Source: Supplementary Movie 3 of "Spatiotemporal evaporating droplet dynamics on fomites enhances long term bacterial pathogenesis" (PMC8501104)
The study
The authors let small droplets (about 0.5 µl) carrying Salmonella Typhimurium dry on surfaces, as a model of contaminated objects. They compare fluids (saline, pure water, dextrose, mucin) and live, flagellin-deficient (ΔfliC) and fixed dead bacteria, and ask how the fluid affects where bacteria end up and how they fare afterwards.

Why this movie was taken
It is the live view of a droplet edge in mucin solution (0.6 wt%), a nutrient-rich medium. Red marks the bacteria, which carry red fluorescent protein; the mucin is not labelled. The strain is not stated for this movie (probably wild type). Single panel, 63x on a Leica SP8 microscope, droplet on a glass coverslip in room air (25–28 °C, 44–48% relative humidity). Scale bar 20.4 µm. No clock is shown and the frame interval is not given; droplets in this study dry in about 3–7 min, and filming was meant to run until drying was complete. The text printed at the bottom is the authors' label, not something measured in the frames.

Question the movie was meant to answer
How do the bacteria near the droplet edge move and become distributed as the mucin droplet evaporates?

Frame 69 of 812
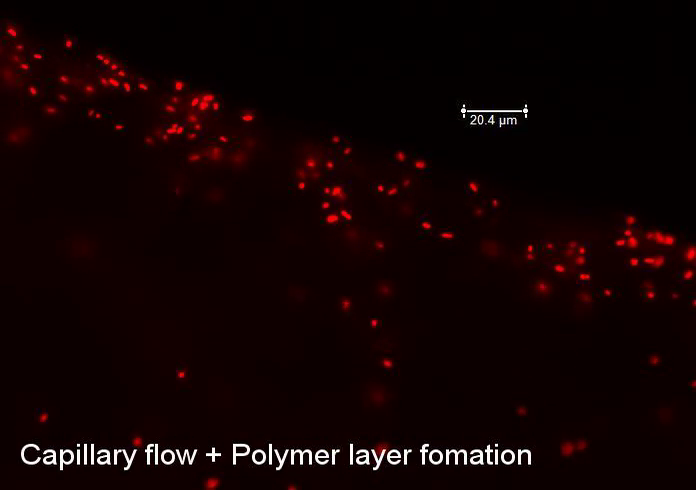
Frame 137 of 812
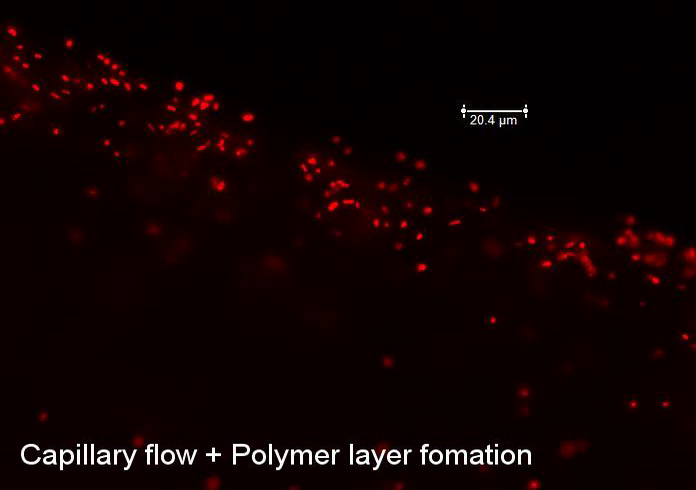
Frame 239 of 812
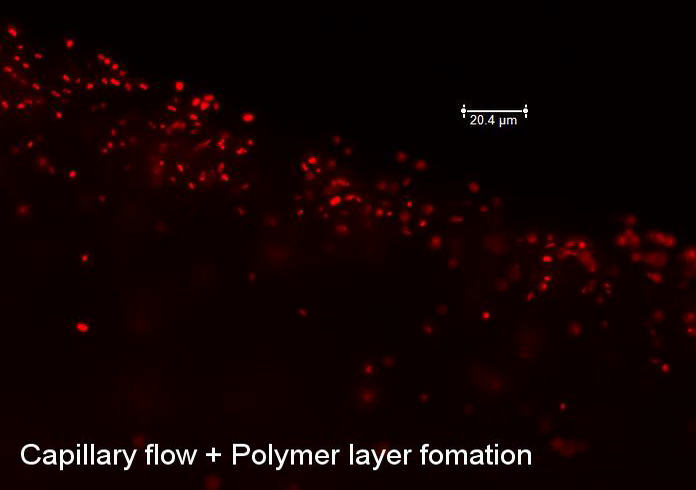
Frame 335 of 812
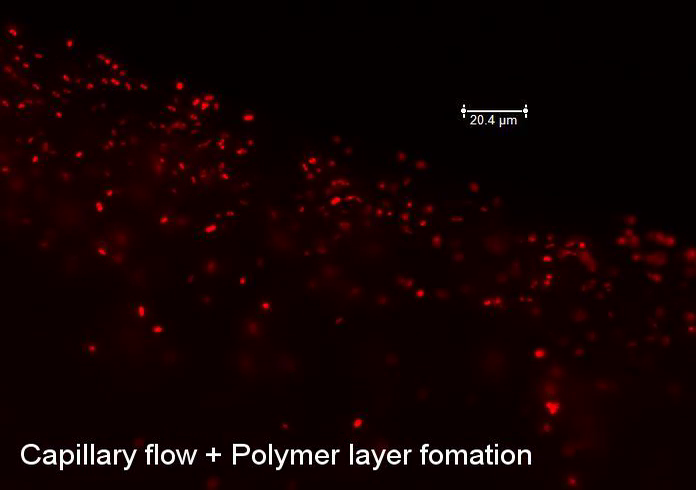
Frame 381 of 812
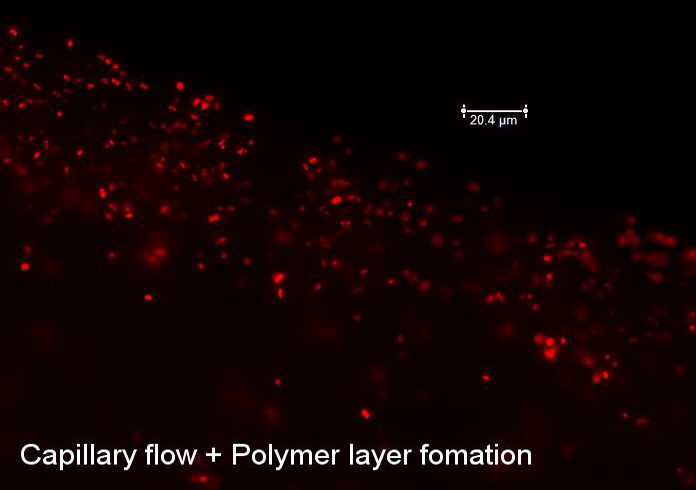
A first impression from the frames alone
The braking pattern moves inward nearly unchanged, raising the possibility that the outer band has stopped drawing water. Seen: newcomers enter at broadly similar speeds through much of the movie and brake over a limited distance, but the place of braking moves inward. Established: in a pinned droplet, outward flow replaces water lost downstream, so thicker fluid alone need not stop it if the rim keeps evaporating and the surface height is maintained. Inference: the arrested band may have become a nearly dry or weakly evaporating layer, or its surface may sink instead of being refilled. Arrest would then mark a travelling drying front as well as viscous trapping, which matters because locked cells might already be short of water.

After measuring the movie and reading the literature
Mucin drop edge stops bacteria progressively farther inward
In one film of a drying mucin droplet, the place where drifting bacteria brake and lock in place moves steadily inward from the rim, but the film cannot tell us whether water has also stopped reaching the rim.

Bacteria carried toward the rim of this drying mucin drop do not travel all the way. They slow over some tens of micrometres, creep and lock in place, and the place where this happens moves inward. In one movie, the position where outward speed falls to 10 um per 100 frames moves from about 20 to 88 um from the rim by frame ~700. Among 164 cells seen to arrive and stay, later arrest goes with greater distance from the rim (r=0.80); three of three sectors agree, at 8.8-10.2 um per 100 frames. Some cells do lock late, well behind the front.

Two parts of the first reader's description fail. The braking zone widens, 15.1 to 20.2 um, and the front quickens, 7.3 to 13.2 um per 100 frames; width relative to entry speed was not tested. The pattern also does not last to frame 787: flow dies over most of the tracked field at about frames 695-725.

What stops the cells? The paper already names the likely cause, a growing mucin layer that becomes sticky gel, and plots the late fall in speed. Dextrose lacks such a front. Sharp and blurred cells brake over the same distances, but blurred ones are slower in 9 of 9 bins, so this supports a change in the whole fluid only weakly. Gelation itself is not imaged.

Has the outer band stopped drawing water? The movie cannot say. Where bulk flow ceases, the layer must lose no water, sink, or be fed by water seeping through the polymer, and bacteria cannot report seepage. Water does seep through immobile colloid deposits; in blood, gelled rims are argued to cut off supply. Mucin drops flatten steadily as a whole and leave only ~2 um of deposit, so sinking at some stage is expected, but its timing at the rim is unknown. The authors propose higher, not lower, mass flux at the contact line.

One measurement bears on this weakly. As the flow died, 19 of 28 cells at 50-60 um, previously still, moved outward by more than 0.1 um (median 0.26); within 20 um of the rim only 14 of 54 did, which is noise. I infer that the inner part of the locked band was still deformable, though drying shrinkage could do the same. An earlier, larger figure from region registration included cells farther in that were still creeping.

The result is a measured example of inward arrest in mucin. The idea of a starved, gelled rim is already discussed for blood, and here stays possible for the outermost rim at about 12%. Height maps, a water readout or tracers far smaller than bacteria would decide it.

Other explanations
1) Outer band largely stopped evaporating, as proposed: about 15%. For: no bulk motion outside the front; reduced evaporation from a consolidated rim is discussed for blood. Against, weak: at d=50-60, 19 of 28 locked cells moved >0.1 um outward late, so that part was probably still deformable, though drying shrinkage could do this. At d<20 only 14 of 54 did, at noise level: dry, stiff or glued to glass, not distinguishable.
2) Water seeps through immobile polymer and evaporates: about 40%, compatible with gelation. For: shown in close-packed colloid deposits. Not visible here.
3) Arrested layer sinks, using its own water: about 40%, compatible with gelation. For: final deposit only ~2 um tall; contact angle of WT mucin drops falls steadily to ~0.4 of its start by 150 s, a whole-drop value, not the rim. Timing relative to arrest unknown.
4) Cells sticking individually to glass or crowding: about 15%. For: blurred and sharp cells are not calibrated in height; late arrests behind the front. Against: wide gaps between arrested cells; no such front in dextrose.
5) Drift or display artefact for the front itself: <3%. Rim registration stable to ~0.1 um except up to ~0.4 um in the earliest frames.

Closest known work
PMC11632657 (passages opened), nearest: drying blood drops; inward gelation along an annular front, halted cells, meniscus recession slowing evaporation, gelled annulus arresting volatile flow to the bed. Same: front tracking and the idea of water supply to a gelled rim being cut. Differs: packed red cells, which they find necessary for halting. PMC11389785 (passages opened): inward-growing colloid deposit through which water keeps flowing; the counter-example. PMC5430651 (passages opened): PEO-colloid drops, stronger pinning; no arrest front in the passages read. PMC5428518, PMC4835725 (search results only). Left as new: only the measured front and braking profile for dilute bacteria in one mucin drop.

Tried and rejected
Brightness/halo as a height or drying readout: rejected, bleaching, focus and quenching not separable. Region-registration shift of 0.4-0.5 um: narrowed after the boxes proved to reach beyond 60 um; per-cell values are smaller. Script crash corrected. Speeds in um/s: rejected, frame interval not given. Cells faster than ~140 um/100 frames may be missed by the linker. Blur as height: kept only as weak evidence, uncalibrated.

